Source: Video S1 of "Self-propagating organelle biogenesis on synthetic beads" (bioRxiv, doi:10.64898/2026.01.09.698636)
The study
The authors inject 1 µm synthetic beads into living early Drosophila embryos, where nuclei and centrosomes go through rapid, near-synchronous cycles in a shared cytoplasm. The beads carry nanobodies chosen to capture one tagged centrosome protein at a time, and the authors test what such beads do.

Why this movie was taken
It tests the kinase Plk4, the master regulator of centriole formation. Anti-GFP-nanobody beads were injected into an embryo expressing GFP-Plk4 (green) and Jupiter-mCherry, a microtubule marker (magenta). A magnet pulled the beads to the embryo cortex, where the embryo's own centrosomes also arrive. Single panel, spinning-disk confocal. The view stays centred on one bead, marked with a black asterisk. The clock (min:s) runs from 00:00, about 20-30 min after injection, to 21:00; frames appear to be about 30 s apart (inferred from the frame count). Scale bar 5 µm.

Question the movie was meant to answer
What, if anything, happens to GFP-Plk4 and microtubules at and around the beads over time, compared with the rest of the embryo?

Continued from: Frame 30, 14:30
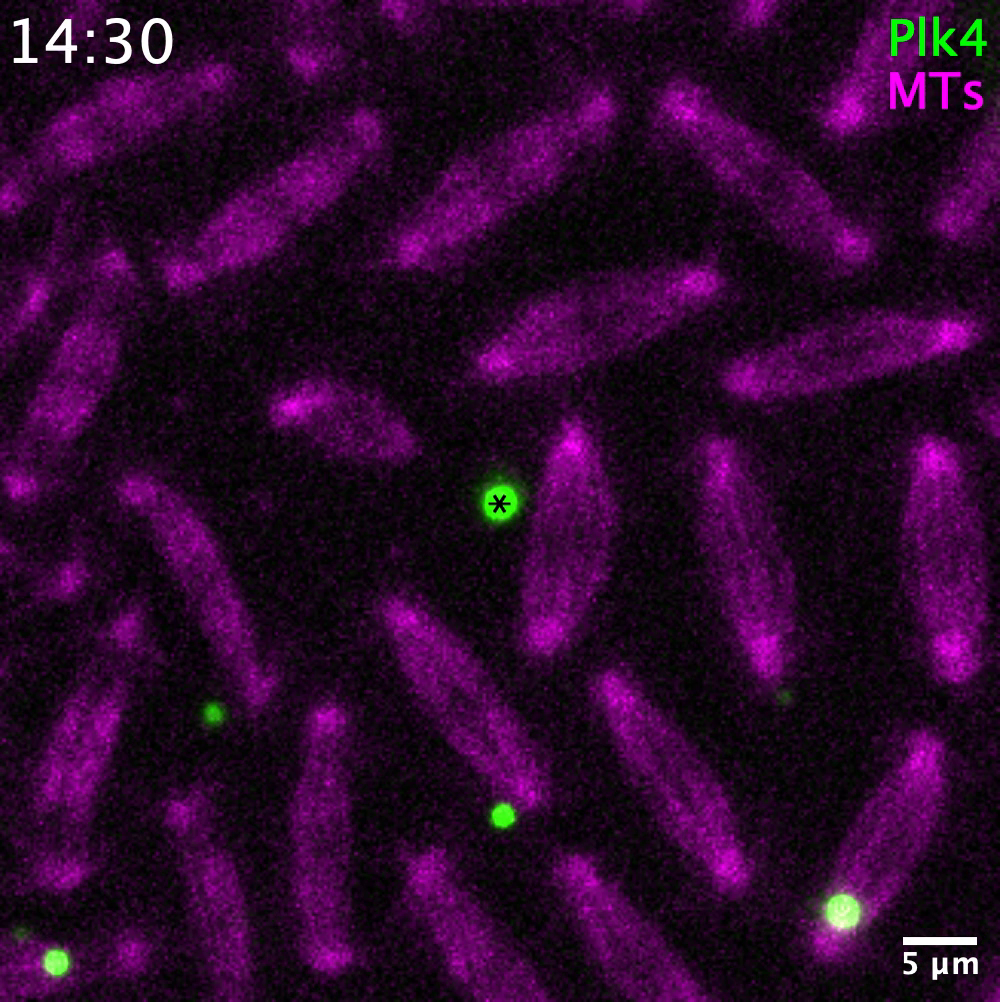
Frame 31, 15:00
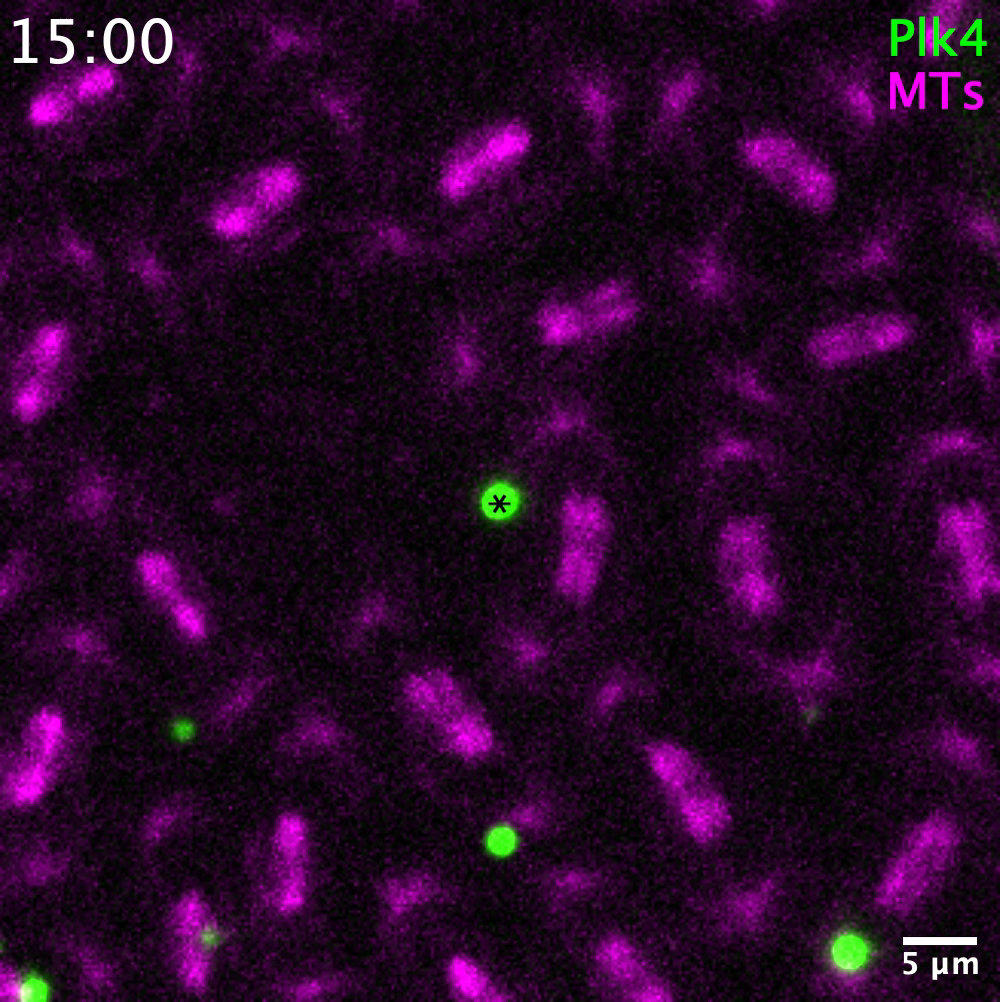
The embryo has passed from anaphase into late anaphase or early telophase, matching 05:00-05:30 about 10 min later. Poles near the marked bead move a further 2-3 µm apart (to about 16 and 17.5 µm), while continuous spindles become dense central bundles about 7 µm long, separated from faint, broadened asters by Jupiter-poor gaps. Falling Cdk1 activity probably removes kinetochore fibres while crosslinkers retain the antiparallel midzone. Bundles toward the left are mostly denser and more waisted than those on the right, supporting the mitotic-exit wave.

The short abnormal spindle leaves no visible central bundle or clear asters, echoing the failed tripolar midzone, although sinking out of focus remains possible.

The marked bead stays Plk4-loaded and bare. The lower-right bead loses most of its overlapping Jupiter signal as the spindle reorganises, favouring overlap over stable microtubule capture; it lies poleward of the central bundle, so the faint remaining halo could belong to the pole's aster. Another bare bead now borders an aster that is not centred on it.

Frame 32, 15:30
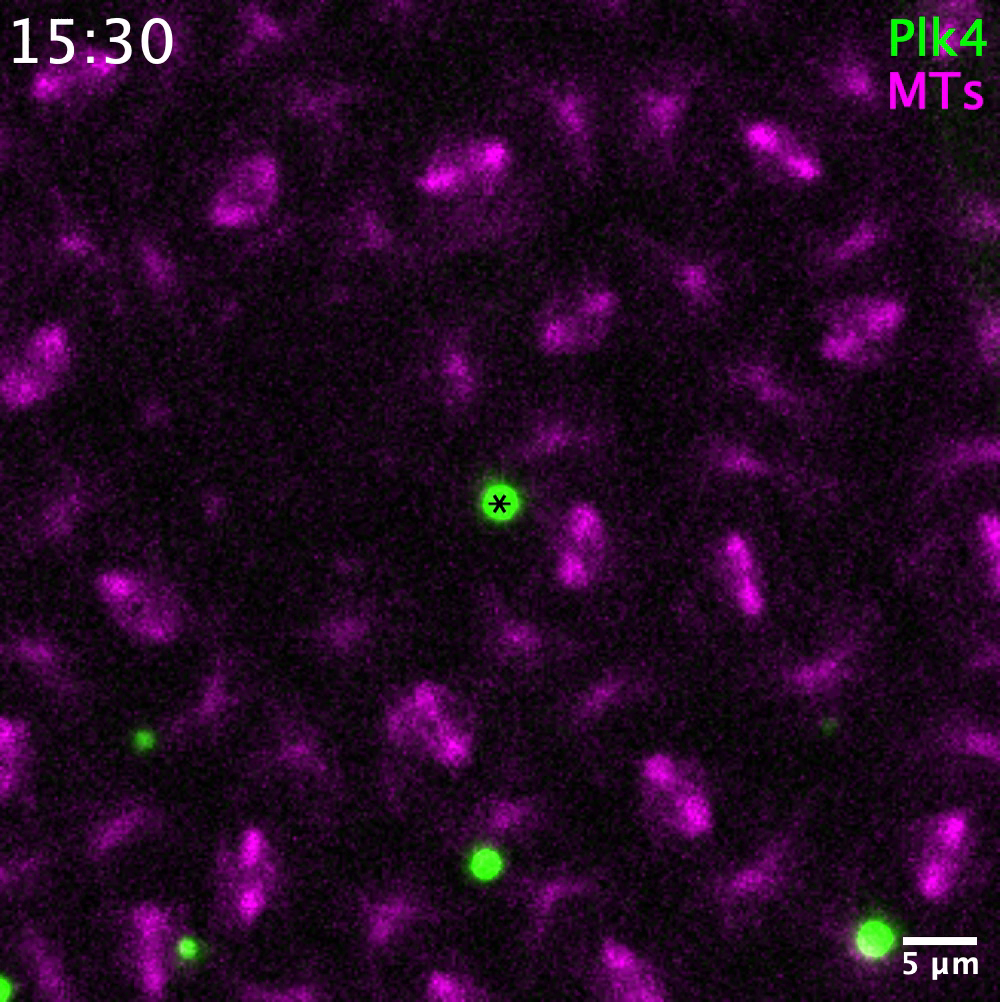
The embryo has moved into telophase, repeating 05:30 about 10 min later. The central spindle beside the marked bead shortens from about 8 to 6 µm, and its daughter asters draw in from 15.5 to 14 µm apart. Many midzones now carry Jupiter at both ends within an oval haze, probably as minus ends disassemble in the compartment left between reforming nuclei. Some right-side bundles only now look as compact and waisted as those on the left did 30 s ago, supporting the mitotic-exit wave. Nuclear units on the lower left spread a further 2-3 µm from the marked bead, while those immediately to its right barely move and only the far right shifts outward by 1-2 µm. This again suggests cortical flow, but a less symmetrical one than at 05:30.

The gap still holds no central spindle. The marked bead remains Plk4-loaded and bare, and the bead below it separates from its neighbouring aster, from about 2.5 to 3.5 µm.

The lower-right bead is the exception to watch: a small Jupiter patch stays with it as it moves almost 2 µm. It lies roughly where that spindle's pole should be, so an attached embryonic centrosome or captured microtubules are both possible.

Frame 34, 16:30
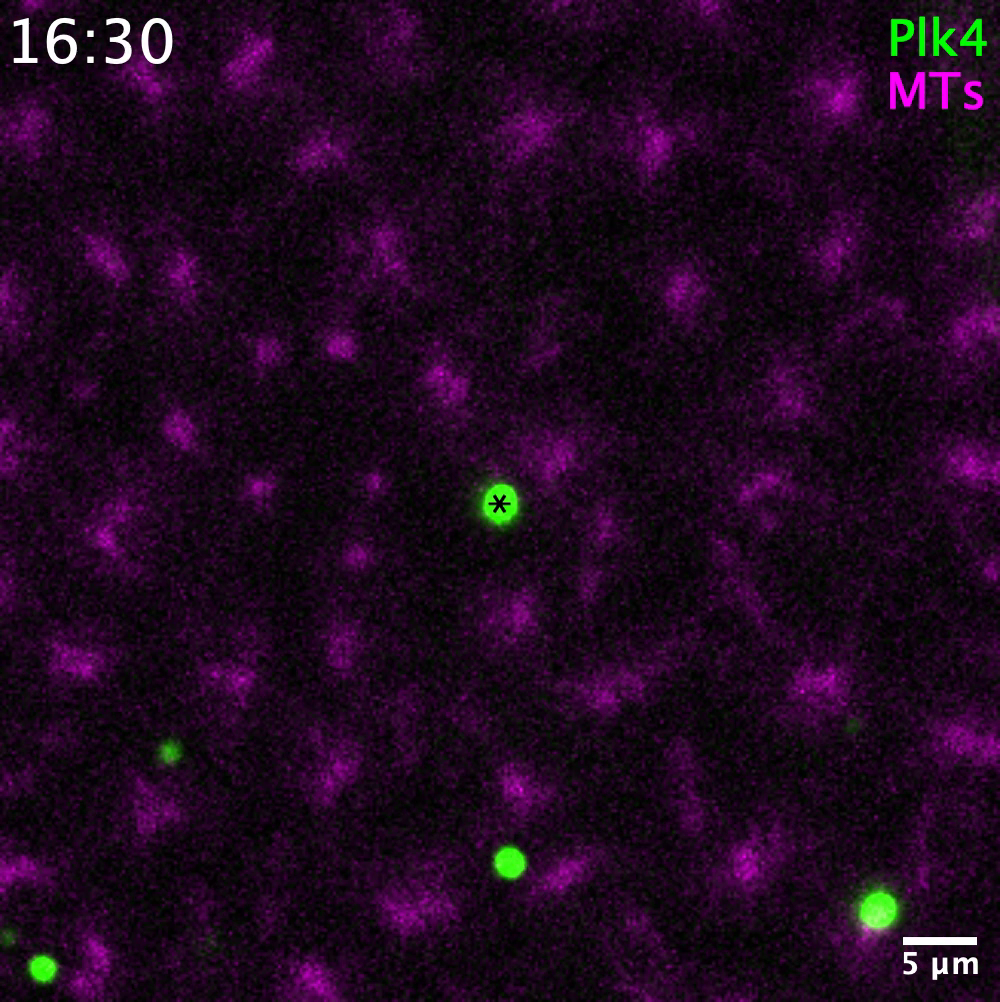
The embryo is leaving telophase for its next interphase, matching 06:30 ten minutes earlier. Central spindles lose most of their dense end signal by 16:00, and by 16:30 only faint streaks remain, mainly on the right, again fitting the mitotic-exit wave. Midzone crosslinking is probably giving way as microtubule organisation returns to centrosomes. Asters become more compact, and the daughter pair flanking the marked bead relaxes from about 13.5 to 11 µm apart.

In the gap, about six small foci reappear, faintly at first. Centrosomes there therefore probably persisted through the failed division, out of focus or weakly active; I would withdraw permanent inactivation. Fallen nuclei in fly embryos can leave centrosomes at the cortex, but nuclei are unlabelled.

The lower-right bead's Jupiter patch persists off-centre, where the sister pole of its dissolving spindle should lie, with no other aster there. That favours an embryonic centrosome. The marked bead stays Plk4-loaded and bare after a second mitotic exit.

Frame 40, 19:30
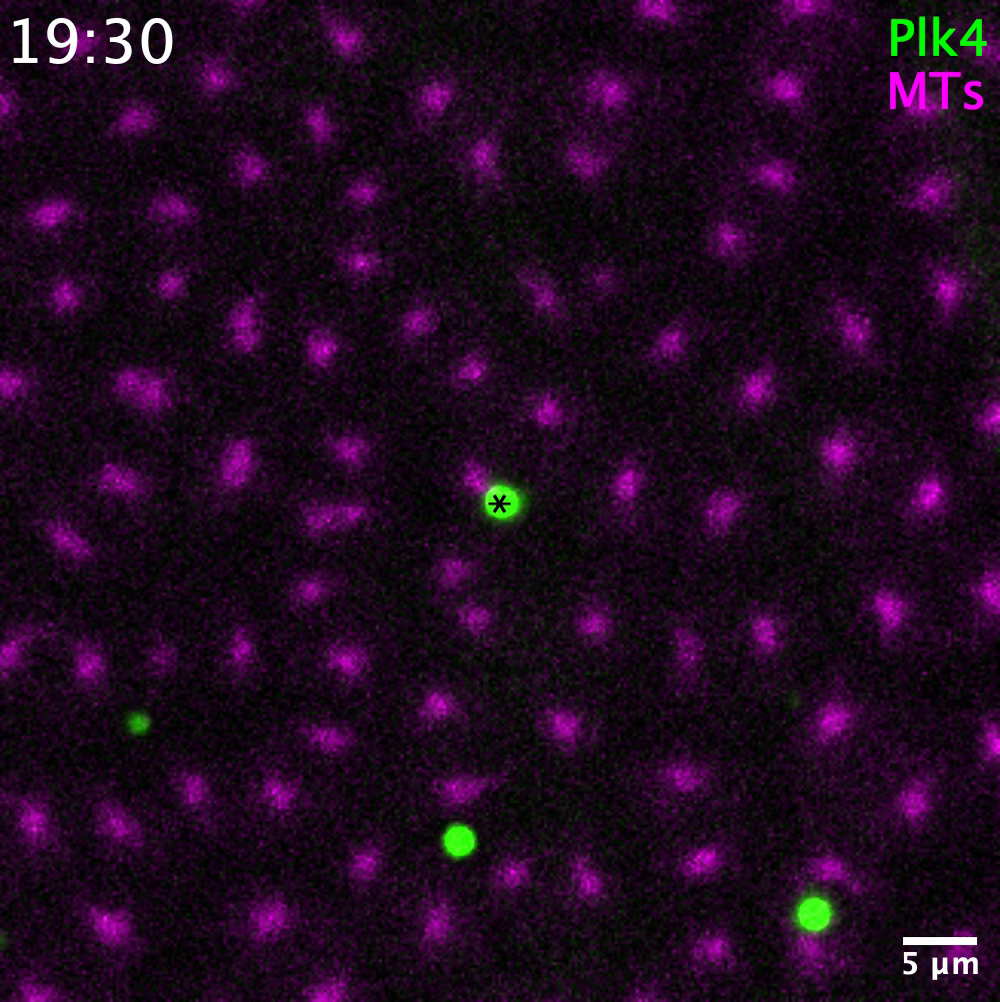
The embryo is in its next interphase, and its duplicated centrosomes separate much as they did around 07:00-08:30. Midzone remnants go, then asters resolve into pairs by 17:00-17:30. A pair below and right of the marked bead widens from 3 to 4.6 µm between 17:30 and 18:30, then only to about 5.2 µm by 19:30, probably as motors spread asters around smaller nuclei.

The six foci in the gap brighten but barely separate; two become doublets only about 2 µm wide. Without nearby nuclei, they would lack envelope dynein to pull them apart, so nuclear fallout regains support.

The lower-right bead's Jupiter patch divides into two asters, about 5.7 µm apart on opposite sides of the bead, strengthening the case for an embryonic centrosome. The aster now touching the marked bead is likewise half of a pair that split above it, its partner about 6.6 µm away. Neither bead shows an aster of its own; the bead below dims and recovers, probably through focus.

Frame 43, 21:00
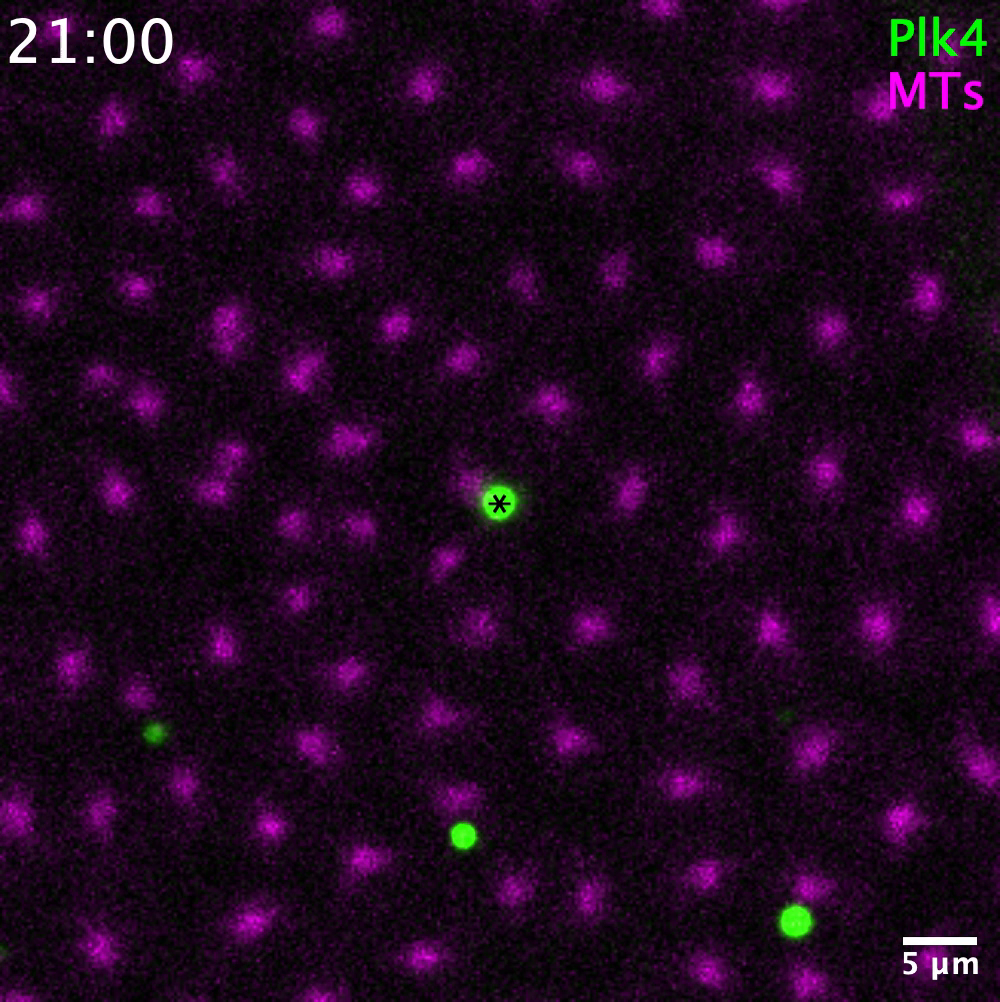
The embryo is still in interphase at the end of the movie, and its centrosomes keep separating. The pair below and right of the marked bead widens from about 5.4 to 6.7 µm. No nuclear haze or spindles stand out, although the previous mitotic entry began 10 min earlier, so this interphase may be longer, as in other late syncytial cycles.

In the gap, one doublet opens from about 2.3 to 4.8 µm and a second reaches about 3 µm, but the other four foci stay single or barely split. Separation there remains slow, still consistent with missing nuclei, though the one open pair shows that it is not fully blocked. The new doublets suggest that these centrosomes keep duplicating; free centrosomes can do so without nuclei in fly embryos (PMC3154958).

The marked bead's adjacent aster fades but stays about 2.3 µm away as its partner moves to 7.6 µm, so it remains an embryonic centrosome. The lower-right bead now lies nearer the other of its two flanking asters, and the bead below only briefly approaches one.

Through two mitoses, these Plk4-loaded beads never organise a convincing aster. Captured Plk4 alone therefore appears insufficient here, although its kinase activity and pericentriolar recruitment were not measured, and nanobody capture could impair it.

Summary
In this syncytial embryo, nuclei cycle nearly in step, and microtubule organisation passes between centrosomes and spindles. Falling Cdk1 activity probably drives each mitotic exit. Asters dim (01:30, 11:00), then brighten while the Jupiter haze of nuclear regions rises by about a fifth (02:00, 11:30), probably as envelopes become permeable. Spindles assemble by 02:30 and 12:00, elongate in probable anaphase B around 04:30 and 14:30, and become central bundles by 05:00 and 15:00. These dissolve by about 07:00 and 17:00 as asters resolve into separating pairs, so centrosome numbers rise through two cycles. The embryo ends in interphase.

Plk4 normally starts daughter centriole formation on existing mothers. Here the beads are heavily loaded with GFP-Plk4 from the start. The marked bead stays loaded throughout but does not visibly acquire an aster of its own. Asters that meet beads can mostly be traced to embryonic pairs: one approaches the marked bead by 08:30 and leaves by 11:30, and another touches it from about 18:30.

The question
The beads concentrate GFP-Plk4 far above the embryo's centrosomes, which show almost none at this display setting. Saturation and focus prevent measurement of further loading. Captured Plk4 does not detectably organise microtubules: the marked bead is bare at 00:00, 04:30 and 14:30, beside active centrosomes or spindles. Adjacent asters at 08:30 and 21:00 belong to embryonic pairs. The lower-right bead at 14:30 is ambiguous, but its Jupiter patch later splits into two flanking asters, favouring an embryonic centrosome.

The answer is clear for visible asters at the marked bead, but partial overall. Kinase activity, downstream recruitment and centriole formation are not shown. No positive-control bead is included here, but in the study's Sas-6/Ana2 movie (Video S3) most beads carry a Jupiter halo, commonly 1.5-2 times the surrounding level, before centrosomes arrive.

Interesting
1. A tripolar spindle (02:30-05:00) loses its midzone early. Its three poles each split in two, and the six resulting asters can be followed to 12:00. The nuclear haze between them vanishes by 09:30, before the next mitosis, while neighbours keep theirs; the foci then dim, a short abnormal spindle appears among them, and six foci return. Tripolarity and this lineage are fairly certain; nuclear fallout is likely, and its cause unknown. An extra centrosome may have started it. Histone and centriole markers with z-stacks would test this, and uninjected embryos would show whether injection contributes.

2. Centrosomes keep separating through a second cycle despite Plk4-rich beads. Enough Plk4 for duplication probably remains available, although duplication itself is unseen. My confidence is moderate. Counting centrioles with Asl and Sas-6 markers, and measuring cytoplasmic Plk4 with and without beads, would test sequestration.

3. The second mitotic exit proceeds earlier on the left (14:30-15:30), and the left already leads spindle assembly at 12:00. The phase difference therefore exists at entry and is carried to exit, as with the matching metaphase and anaphase wavefronts described in fly embryos (PMC3813724). The lag is fairly certain; whether a travelling wave or a fixed gradient produces it is not. A Cdk1 or cyclin B sensor imaged across the whole embryo would distinguish them.

